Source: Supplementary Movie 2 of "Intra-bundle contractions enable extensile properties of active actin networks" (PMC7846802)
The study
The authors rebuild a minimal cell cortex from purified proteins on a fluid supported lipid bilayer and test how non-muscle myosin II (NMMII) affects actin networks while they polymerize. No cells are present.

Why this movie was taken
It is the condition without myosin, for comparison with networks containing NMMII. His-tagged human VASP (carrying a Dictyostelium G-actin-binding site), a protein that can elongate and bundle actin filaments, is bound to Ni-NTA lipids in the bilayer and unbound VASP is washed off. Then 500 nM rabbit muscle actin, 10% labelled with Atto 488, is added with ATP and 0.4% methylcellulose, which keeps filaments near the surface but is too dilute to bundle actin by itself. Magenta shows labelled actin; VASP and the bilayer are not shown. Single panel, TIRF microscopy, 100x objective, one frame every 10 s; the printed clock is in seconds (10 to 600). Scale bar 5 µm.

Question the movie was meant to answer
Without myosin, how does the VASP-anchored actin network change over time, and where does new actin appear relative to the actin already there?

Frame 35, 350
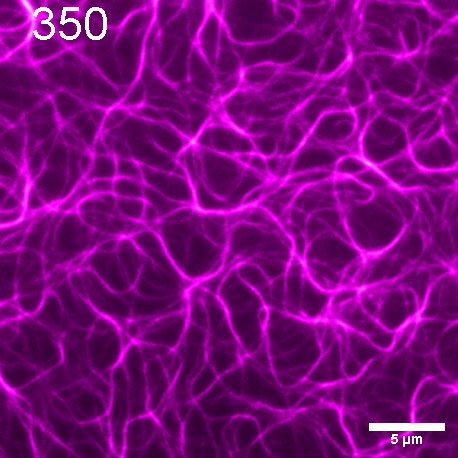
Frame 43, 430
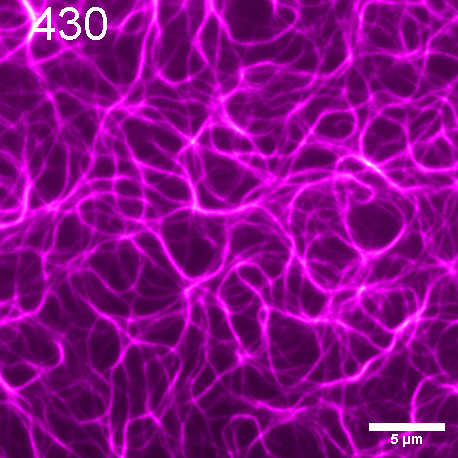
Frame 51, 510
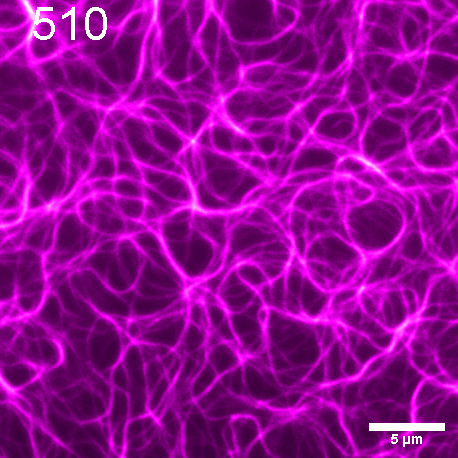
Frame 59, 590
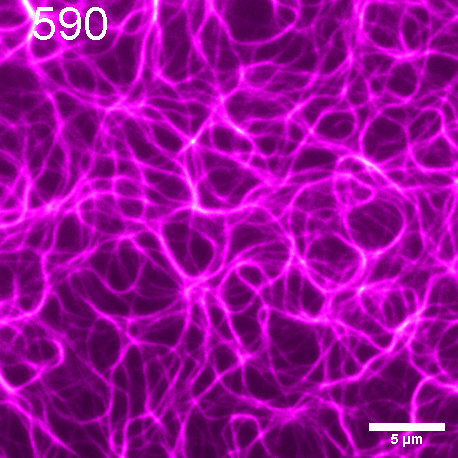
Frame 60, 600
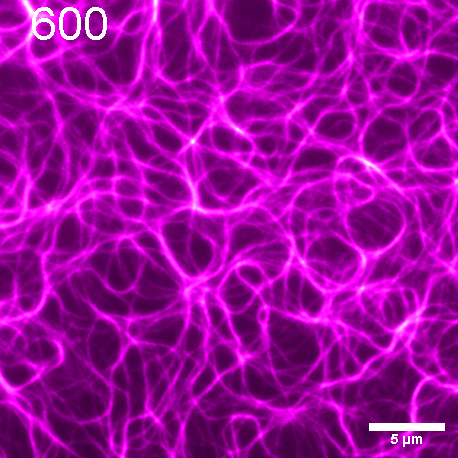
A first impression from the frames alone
The switch from bundle-favoured to even actin gain overlaps with bundle loosening, as if a fixed VASP pool were being diluted. Frames and notes: bundles gain about twice as much per area as gaps until about clock 350, then the gain evens out; over the same late period a smooth bundle splays into a fan and fine unbundled strands multiply. Background: unbound VASP was washed off, so bound VASP cannot be replenished while filamentous actin keeps rising. Inference: VASP per filament falls, so new filaments stay single and weakly crosslinked bundles loosen. This offers one cause for several late changes that the notes explain separately. Bundle saturation or jamming could give the same partition.

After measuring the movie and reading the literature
Actin bundles level off; no general loosening seen
In a purified actin network grown on membrane-bound VASP, bundles stop standing out further from their close surroundings after about 340 s, but they still gain more actin than the gaps, they do not generally split, and whether VASP runs short was not tested.

What could not be tested comes first: VASP is not labelled, its density is not varied, and no second growing myosin-free movie exists. The cause of any late change is therefore open, and everything below describes one network.

The first reader saw bundle-favoured growth become even after about 350 s while bundles loosened, and proposed that a fixed VASP pool was being diluted.

Gain does not become even. With masks built equally from both ends of each interval, bundles out-gain gaps in 40 of 40 tiles over frames 35-58. The whole-field ratio is 2.62 (2.28-2.96), where a constructed even gain gives 0.95. Two things exaggerate the evening. Magenta clips and the excess goes into green: for the brightest 5%, red alone gives a ratio of -0.03 from frame 46, against 0.70 decoded. And masks drawn at one date give opposite answers depending on the date. Clipping matters little for the broader top 20%.

A gradual decline is real. The median tile ratio falls from 2.75 to 1.84. In bright segments chosen from both end frames, contrast over close flanks rises in 30 of 37 before frame 34, in 25 of 48 to frame 46, and in only 12 of 47 afterwards; yet cores still brighten in 40 of 45 over frames 34-58. Late actin thus goes to cores and flanks alike, and less to open gaps. This happens as overall gain slows from about 3.7 to 1.3 units per frame.

General loosening is not seen. Over frames 34-58, 3 of 45 segments gain a resolved strand and 7 lose one. The named bundle keeps its position and its brightness while a second strand, resolved by frame 31, grows beside it (pictures). A small sideways shift, and 2 of 49 segments chosen at frame 34 with dimmer cores, leave room for rare local loosening. Fine strands multiply mainly before frame 35.

The source paper reports growth alongside bundles and slow widening, bundle-marking by actin added after 20 min, with fine strands too, and barbed ends along bundles at about 10 min. Without VASP only single filaments form, so dilution is reasonable in principle. Entanglement arrest, a plateau in fascin bundling and dependence on actin-to-VASP ratio in droplets are known.

I conclude: an ordinary levelling of bundle contrast as growth slows (about 0.65), with blocking or optical limits as possible contributors, and VASP dilution untested and unlikely as main cause (about 0.1).

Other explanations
1. VASP pool diluted by actin: about 0.1 as main cause. For: VASP washed off before actin; without VASP only single filaments form (Supp Fig 1); plateau and late contrast fall. Against: no net splitting, 3 gained vs 7 lost of 45; most new ridges precede f35; actin added after 20 min still marks bundles, with fine strands too (Fig 5b); bundles present at 20 min (Fig 2c). Decisive tests (labelled VASP, VASP density series, VASP in solution) cannot be run on these files.
2. Bundle saturation, steric blocking or kinetic arrest: about 0.3 as contributor. For: levelling is what entanglement arrest would give. Against: cores still brighten in 40 of 45. Not separable from monomer depletion.
3. Optical: bleaching of older actin, bundles leaving the evanescent field, haze: about 0.3 as contributor. For: would flatten bright structures. Against: 10 s interval chosen to avoid bleaching and scavenger system used; no control in the movie.
4. Camera saturation: about 0.05; almost no decoded pixels at ceiling, raw data not available.

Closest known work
Nearest opened: PMC7846802 (source, opened): same movie, growth alongside bundles and widening; lacks the time course of contrast and gap gain. 
PMC5187503 (opened at passages): theory of bundling followed by entanglement arrest; rods in 3D, no bilayer VASP.
PMC9479110 (opened at passages): fascin-bundled fraction rises over time to a plateau; different crosslinker, preformed filaments.
PMC11009352 (opened at passages): simulated VASP droplets; more actin gives more diffuse, locally bundled networks, inversely to VASP tetramer; no bilayer, no late switch.
PMC4543927: abstract only.
Left as new: only the measured levelling of bundle contrast in one bilayer-VASP network.

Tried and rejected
Masks from one date: answer reverses. Segments chosen at one end: answer reverses (38 of 49 fall vs 33 of 53 rise), replaced by both-end choice. My own first reading that the decline was mostly artefact: narrowed after checks. Red channel alone: clipped. Proportional control: nearly circular. Drift, repeats: none found. Myosin movies as repeats: confounded. Nine searches found no bilayer-VASP dilution switch; index covers titles and abstracts only.

